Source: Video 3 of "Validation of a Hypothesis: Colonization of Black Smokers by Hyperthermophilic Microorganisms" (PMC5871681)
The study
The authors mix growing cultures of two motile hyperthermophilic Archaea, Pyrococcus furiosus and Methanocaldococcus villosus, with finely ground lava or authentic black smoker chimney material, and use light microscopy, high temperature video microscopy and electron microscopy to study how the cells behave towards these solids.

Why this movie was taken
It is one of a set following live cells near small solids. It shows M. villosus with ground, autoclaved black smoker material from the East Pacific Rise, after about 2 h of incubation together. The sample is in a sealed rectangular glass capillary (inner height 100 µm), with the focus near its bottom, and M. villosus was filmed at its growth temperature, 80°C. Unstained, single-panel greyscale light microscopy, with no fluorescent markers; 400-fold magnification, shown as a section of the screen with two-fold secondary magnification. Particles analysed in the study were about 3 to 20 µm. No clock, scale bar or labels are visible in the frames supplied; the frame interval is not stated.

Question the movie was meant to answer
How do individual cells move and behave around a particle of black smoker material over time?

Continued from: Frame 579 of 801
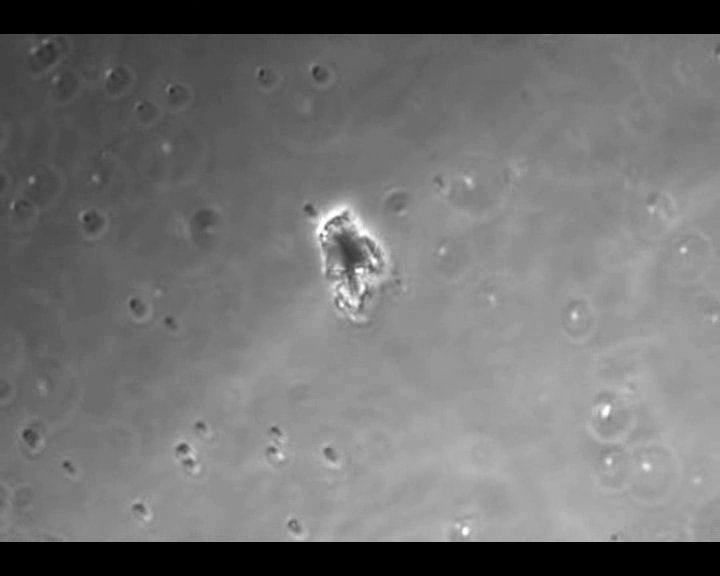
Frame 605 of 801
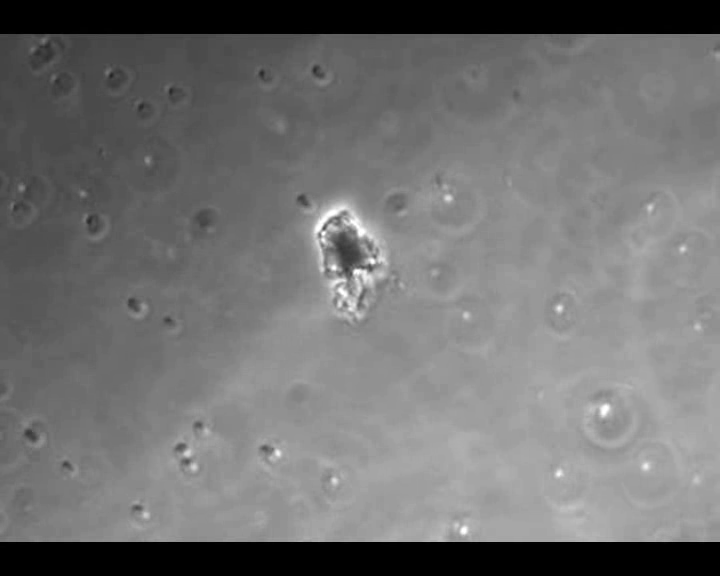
The visiting cell stays at the rock's upper near corner, shuttling out and back by less than a cell diameter without closing the small gap to the mineral. It remains in focus while neighbouring fluid moves, so a short, flexible tether, plausibly archaella, is a reasonable guess. The flank cell's departure shows that even a long hold can end.

The gentle current continues. Blurred cells on both sides of the rock drift together, obliquely downward toward the near side, by roughly one to two diameters, while sharp floor cells hold their places. Anchoring to the glass, or slower flow beside it, could explain the contrast. A far-side cell outruns this drift as it leaves a stationary neighbour, so it is probably swimming.

On the near side, one partner of a stacked pair swings down against the other, perhaps on a loose link. A compact cell nearby moves off and widens into a bright-centred ring, leaving the floor, and another exits the field.

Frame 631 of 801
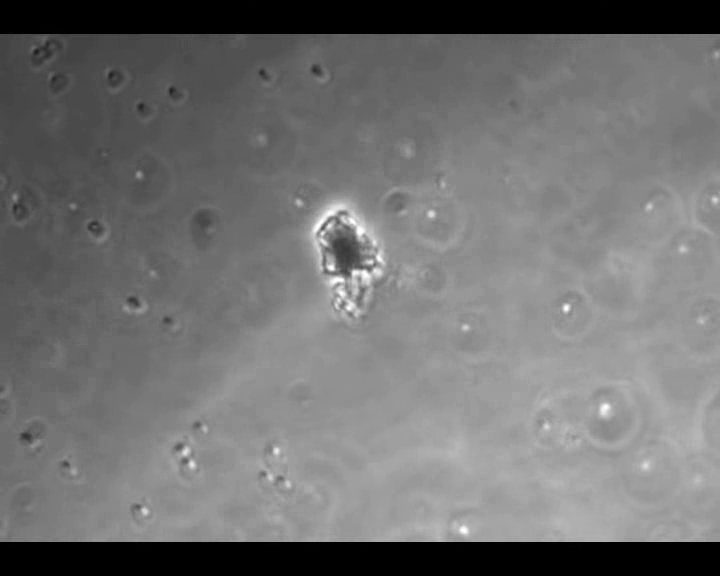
The visiting *M. villosus* cell explores the rock's tip in three dimensions rather than staying at one height. It arcs from the upper near corner to above the tip, loses its compact outline, then swings back as a bright-centred ring. Neighbouring cells keep their focus, so it has really changed depth, probably rising beside the mineral. It stays about a diameter or less from the edge, which fits archaella-driven probing or a long, flexible tether. Its last shift matches the current's direction, however, so release may be starting.

That current continues: several ringed cells creep about a diameter obliquely toward the near side while floor cells hold their places. A faint cell above the rock descends several diameters, faster than the drift, but remains at another depth.

Other cells approach neighbours instead. On the near side, one sharpens as it joins a floor body that now resolves into two. On the far side, another travels upward, across the drift, to the large stationary body. Lasting adhesion is unproven for both.

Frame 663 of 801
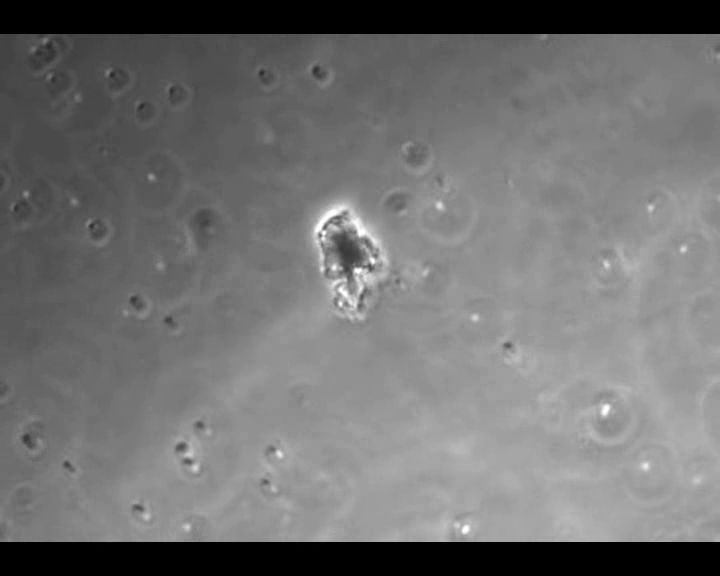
The visiting *M. villosus* cell has left the rock, so its encounter was another temporary one. It slips down beside the upper near corner, shrinks to a faint spot, moves outward and fades into another depth. If archaella held it there, the bond was reversible.

A second cell makes a touch-and-go visit above the rock's far side. It drops toward a stationary blurred neighbour, condenses from a broad ring into a compact body almost against it, pauses, then backs away. On the near side, one of the two cells just resolved leaves its partner and travels about five diameters, widening into a ring. On the far side, the cell beside the large stationary body heads obliquely toward the rock, sharpening, but stops well short.

Several ringed cells now creep slightly back toward the far side, so the current I described was not steady; it has probably slackened or reversed. The late change in the rock's texture accompanies refocusing, without a visible arrival.

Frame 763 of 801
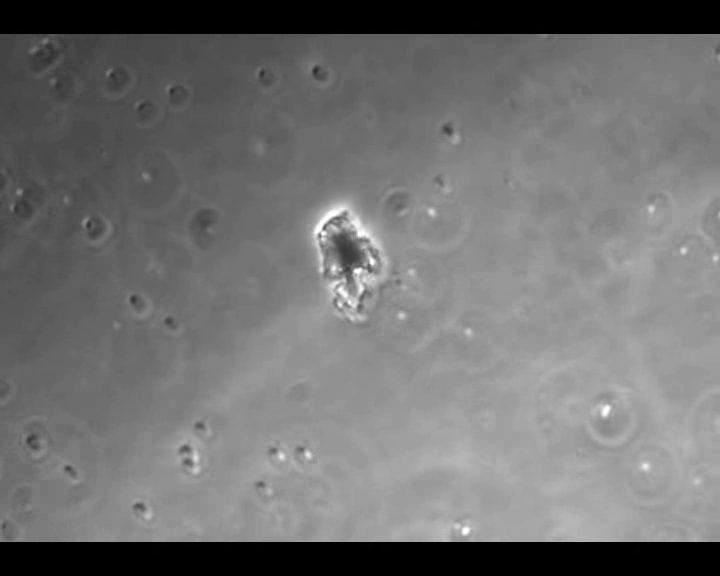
The free *M. villosus* cells keep exploring without visibly settling on the rock, and some slow beside other cells instead. The visitor that had backed away from the blurred cell above the rock's far side moves a few diameters outward, sharpens, then only jitters about one spot. It may be weakly anchored to the glass, though the flank cell's departure shows that such pauses can end.

On the near side, a cell, probably the blurred one that came down past the rock, sharpens near two fixed cells, slips around them and ends beside the upper one. This curved path fits archaella-driven probing; adhesion is unproven.

The far-side cell that had stopped short now makes the last visit to the mineral. It travels below the rock near the floor, passing other cells, and hovers as a compact body three to four diameters beneath the lower tip. It then leaves the floor, widening into a bright-centred ring while neighbours keep their focus, and moves up beside the tip to within one or two diameters. That it rises as it nears the rock means it is probing beside the mineral above the floor; no contact is visible.

Other ringed cells creep slightly toward the near side again, so the reversal I noted was brief.

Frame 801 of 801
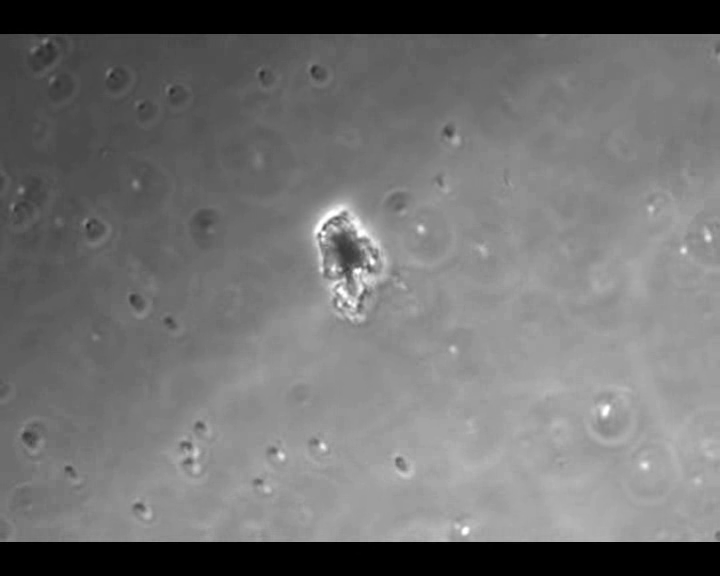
The bright-centred *M. villosus* cell by the rock's lower tip leaves, so this last encounter with the mineral was also temporary. It lingers briefly, then runs steadily away for eight to nine cell diameters, condensing from a ring into a compact dark body as it comes down toward the floor. Other ringed cells drift only about a diameter, obliquely toward the near side. The run outpaces that drift and takes a different course, so archaella-driven swimming explains it better than the current.

Below the rock on the near side, one of two neighbouring bright-centred cells creeps about a diameter away from its partner, which stays in place. The former visitor above the far side still holds its spot, supporting weak anchoring to the glass.

The rock ends with no clearly settled newcomer. In this movie one cell attached to it for hundreds of frames and let go, while the others lingered nearby and left. Such reversible holding would let a cell sample a surface before committing. Rough edges could still hide attached cells, and one particle cannot rule out lasting adhesion elsewhere.

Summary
*Methanocaldococcus villosus* needs to stay near warm chimney rock. From other work, it is heavily archaellated, and these filaments serve fast swimming, adhesion to surfaces and cell contacts (PMC3709152). No frame interval is given, so times are frame numbers.

The population divides into cells that hold their places on or near the floor, some from frame 1 to 801, and free cells that travel, pause, turn and change depth between them. Free cells make brief visits to neighbours (frames 365–479).

At the rock, one cell goes through a whole cycle of attachment and release. It comes down beside the near flank at about 75–91, stops moving by about 101, closes up to the mineral at about 159–175, slips along the edge at 249, and stays almost motionless until about 409. It then loosens, swings out and back (449–481), and leaves by about 503. A second cell reaches the tip by 491, roams the upper corner and tip, then leaves by 663. A third rises beside the lower tip by 763 and leaves by 801.

A gentle current carries free cells together from about 500 to 610, briefly reverses near 650, and is weak afterwards. Long runs that outpace or cross it, or occur without it, are best explained by archaella-driven swimming.

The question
The movie answers the question for one particle. Individual cells approach, slow, linger within one or two cell diameters, and most leave. One cell attached: its movement fell from about half a diameter per two frames to about a tenth, almost as little as cells fixed to the glass, for more than 300 frames, and it later detached. The two later visitors never became still. Many others pass without turning to the rock (169, 217, 259), so I saw no clear homing. No newcomer is clearly settled there at frame 801.

The movie cannot show whether archaella touch the mineral, whether rough edges hide attached cells, or true speeds. One particle cannot establish how often adhesion occurs or lasts.

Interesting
First, the flank cell stopped before it touched the rock, was drawn in, and later loosened in stages. This suggests adhesion through several flexible archaella that form and fail one by one. I have good confidence that the cell was held and then released, and low confidence in the filaments as the cause, since attachment to the glass could explain the first stop. Fluorescently labelled archaella, filmed at 80°C with controlled flow, would test this.

Second, the pair above the rock is joined in frame 1, separated by 169 and reduced to one cell by 365. One daughter may stay anchored while its sister disperses, which would keep a surface occupied while seeding new sites. Confidence is low, since two adhering cells could also part. Tracking lineages from visible constriction onward would test it.

Third, fixed cells persist while free cells often slow beside them. Settled cells may serve as attachment sites, an early step toward a biofilm. I am confident about the fixed cells, but not about attraction. Comparing pause positions with randomised tracks, and with dead cells or inert beads as targets, would test it; viability staining would show whether fixed cells are alive.

